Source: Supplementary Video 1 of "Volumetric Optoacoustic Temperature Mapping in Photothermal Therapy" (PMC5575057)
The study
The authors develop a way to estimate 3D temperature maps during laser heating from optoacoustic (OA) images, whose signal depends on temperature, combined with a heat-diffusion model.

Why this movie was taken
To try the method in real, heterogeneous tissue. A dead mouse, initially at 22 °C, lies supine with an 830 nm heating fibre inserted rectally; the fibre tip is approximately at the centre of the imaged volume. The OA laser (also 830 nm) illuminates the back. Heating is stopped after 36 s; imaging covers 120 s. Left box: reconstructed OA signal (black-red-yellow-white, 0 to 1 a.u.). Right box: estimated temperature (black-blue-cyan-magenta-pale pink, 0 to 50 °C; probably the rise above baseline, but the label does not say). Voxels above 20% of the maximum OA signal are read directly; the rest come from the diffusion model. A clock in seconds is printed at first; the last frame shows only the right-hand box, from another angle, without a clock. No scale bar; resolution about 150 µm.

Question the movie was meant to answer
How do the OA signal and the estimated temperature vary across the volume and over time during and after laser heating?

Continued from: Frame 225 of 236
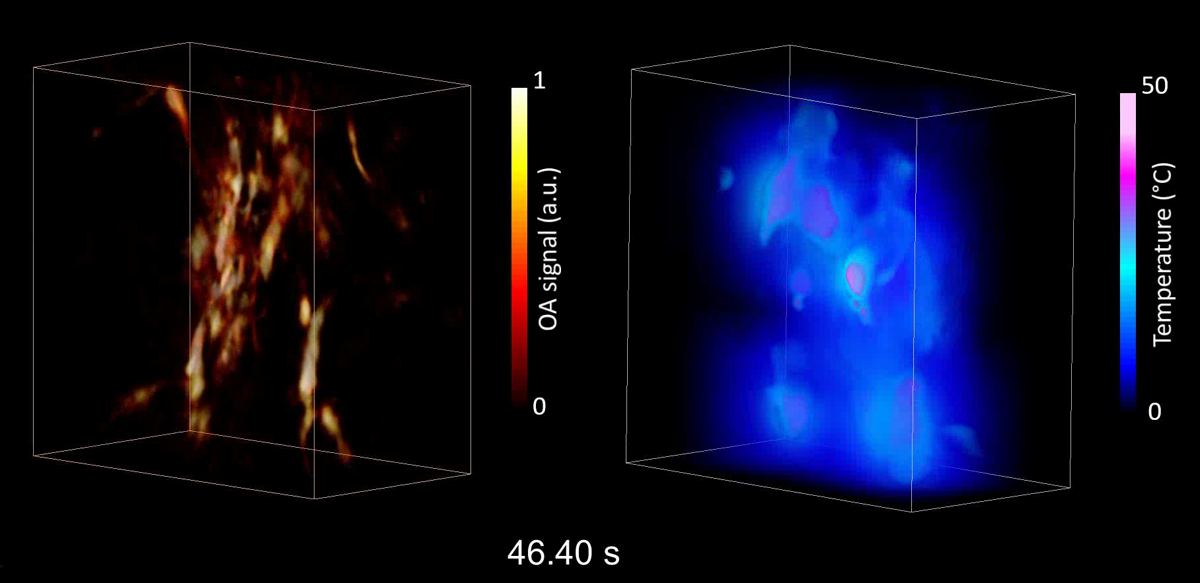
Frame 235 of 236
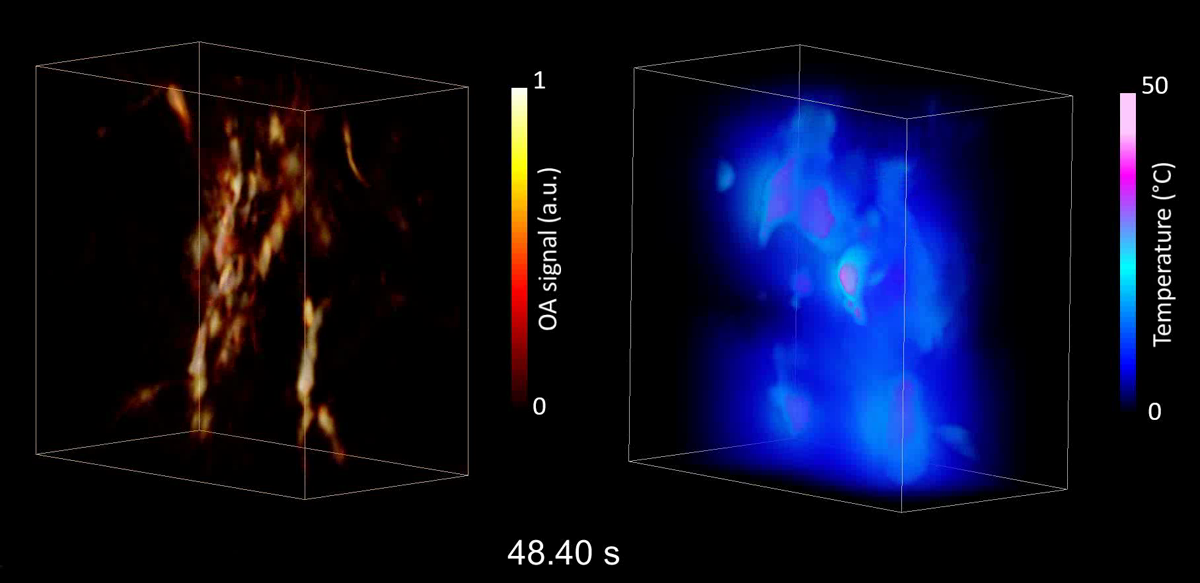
The heated tissue is still losing its stored heat slowly, 12.4 s after the laser stopped, and almost nothing changes visibly over these 2 s. Slow change is expected in the broad warm regions, because steep gradients have already relaxed, no blood flow removes heat, and conduction covers only about a millimetre in this time. The main zone's two remnants, the pelvic patches and the surrounding halo all hold, while the tiny spot loses the last of its hot centre.

The hottest point stays at very roughly 33 °C apart from a brief brightening near 47.8 s. It remains the hottest reading in the volume, but it has cooled by several degrees since switch-off and now changes as little as its surroundings.

The midline and pelvic vessels' OA signal fluctuates, stronger around 47.8 s and weaker by 48.4 s, and the lateral island's curved edge comes and goes with it. The hottest point's brief brightening at the same moment suggests that such fluctuations also reach the temperature estimate. Passive cooling cannot do that, so fluctuating light delivery or display scaling, with threshold crossing, remains the likelier cause.

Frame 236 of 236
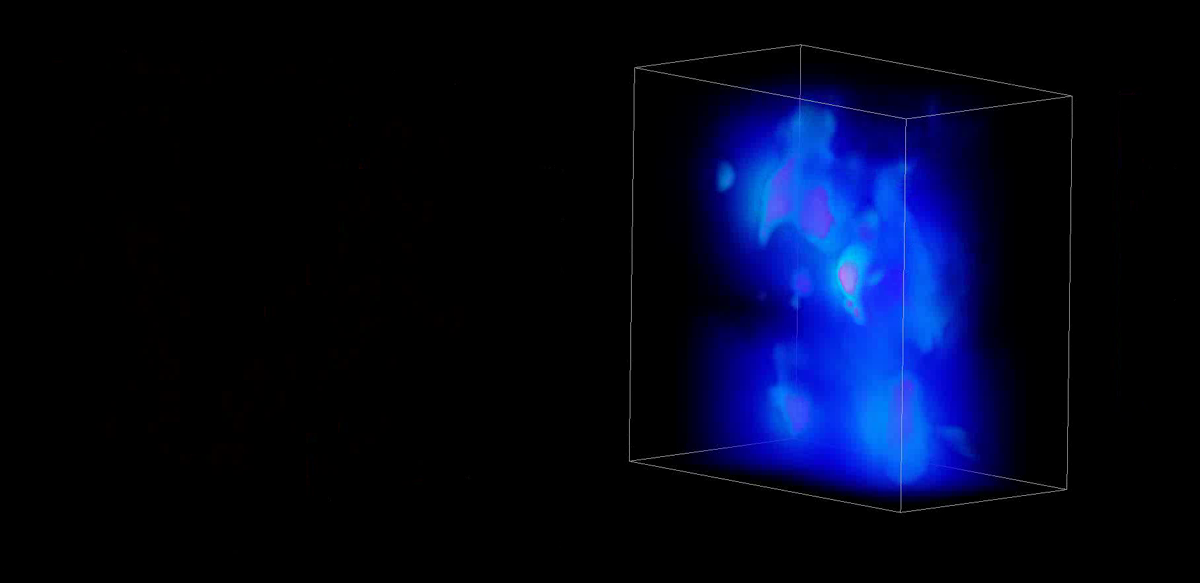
The heated tissue shows no clear change. The midline remnants, pelvic patches, surrounding halo and hottest point keep their positions and extent, seen from almost the same angle as at 48.4 s. The OA panel, scales and clock disappear together, so this is a display ending: the vessels have not lost their absorbing blood. Without a clock, this frame cannot yield a cooling rate.

The map therefore leaves the tissue only partly cooled. That is plausible where stopped circulation leaves conduction as almost the only way out, since spreading heat across 5 to 10 mm should take tens of seconds to over a minute. Imaging continued to 120 s, but the later return toward baseline is not shown here. The most believable thermal story remains local absorption near the fibre, then slow redistribution. The hottest point shares in that cooling, while the flickering lateral island and the abrupt steps in the map remain doubtful as readings of true tissue temperature.

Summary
In this dead mouse, retained blood and gut wall probably absorb the fibre's 830 nm light and warm. The tissue's OA response rises with temperature, so blood-filled vessels can report local heating. With circulation stopped, heat leaves mainly by conduction. The map is blank to 1.30 s, then warm tissue appears in several places at 1.60 s, faster than conduction could cross the volume, so scattered light probably heats several places directly. An abrupt dip at 4.0 to 4.6 s is probably estimate error. By 12.2 s two midline zones flank the volume's centre, with cores reading roughly 25 to 30 °C. By 28.6 s the main zone has an elongated core near 30 °C, a lateral hottest point reads roughly 35 °C, and patches near the pelvic vessels are warm. The hottest point peaks near 40 °C at about 33 to 36 s. The hot areas contract from about 33.5 s, before the stated end of heating at 36 s. The main core persists to 40.4 s, then breaks into two remnants, mostly by about 43 s, while the halo widens. At 48.4 s the hottest point reads roughly 33 °C and the tissue is only partly cooled.

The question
The movie answers this partly. The estimated temperature is patchy: it rises fast until about 3 s and more slowly afterwards, its hot areas peak near 33 s, and after 36 s the cores shrink while their surroundings warm (frames 14, 54, 136, 165, 195, 225). The OA signal is strongest in midline and pelvic vessels. It strengthens across the volume until about 25 s, stays high to about 32 s, then falls everywhere before switch-off and flickers during cooling, apart from a one-frame, volume-wide jump at 28.8 s (frame 137). An edge vessel where no heat is mapped follows the same rise and fall, so displayed brightness does not simply follow local temperature. Much of the smooth halo probably comes from the diffusion model. No independent thermometer checks accuracy, the scale may show a rise, and the timed sequence ends at 48.4 s, leaving later cooling unseen.

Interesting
First, OA signal turns down at about 32 s and the map's hot areas at about 33.5 s, both before the stated switch-off. The vessel without mapped heat falls too, so weaker imaging light or display scaling, passed on to the estimate, is likelier than early cooling; a clock offset could add to it. Haemoglobin chemistry might also matter in the hottest tissue: heated, deoxygenated blood in excised tissue developed an absorption band near 830 nm (PMC13559164), which the method would read as heat. I am confident of the timing, not the cause. Logging both lasers' output, a thermocouple, and a second wavelength would separate these.

Second, patches near the pelvic vessels warm far from the fibre tip, and the vessels' side branches gain OA signal with them. Their blood may absorb scattered light and become a secondary heat source, which would matter for sparing vessels. Confidence is low, because the edge vessel gains without mapped heat. Thermocouples, or repeating after flushing out the blood, would test it.

Third, the midline heats in two unequal zones rather than around one central focus. Gut contents, gas or local blood might steer light and heat. I am moderately sure of the pattern, but not its cause. Anatomical CT or MRI, and repeats with an emptied rectum or moved fibre, would test it.

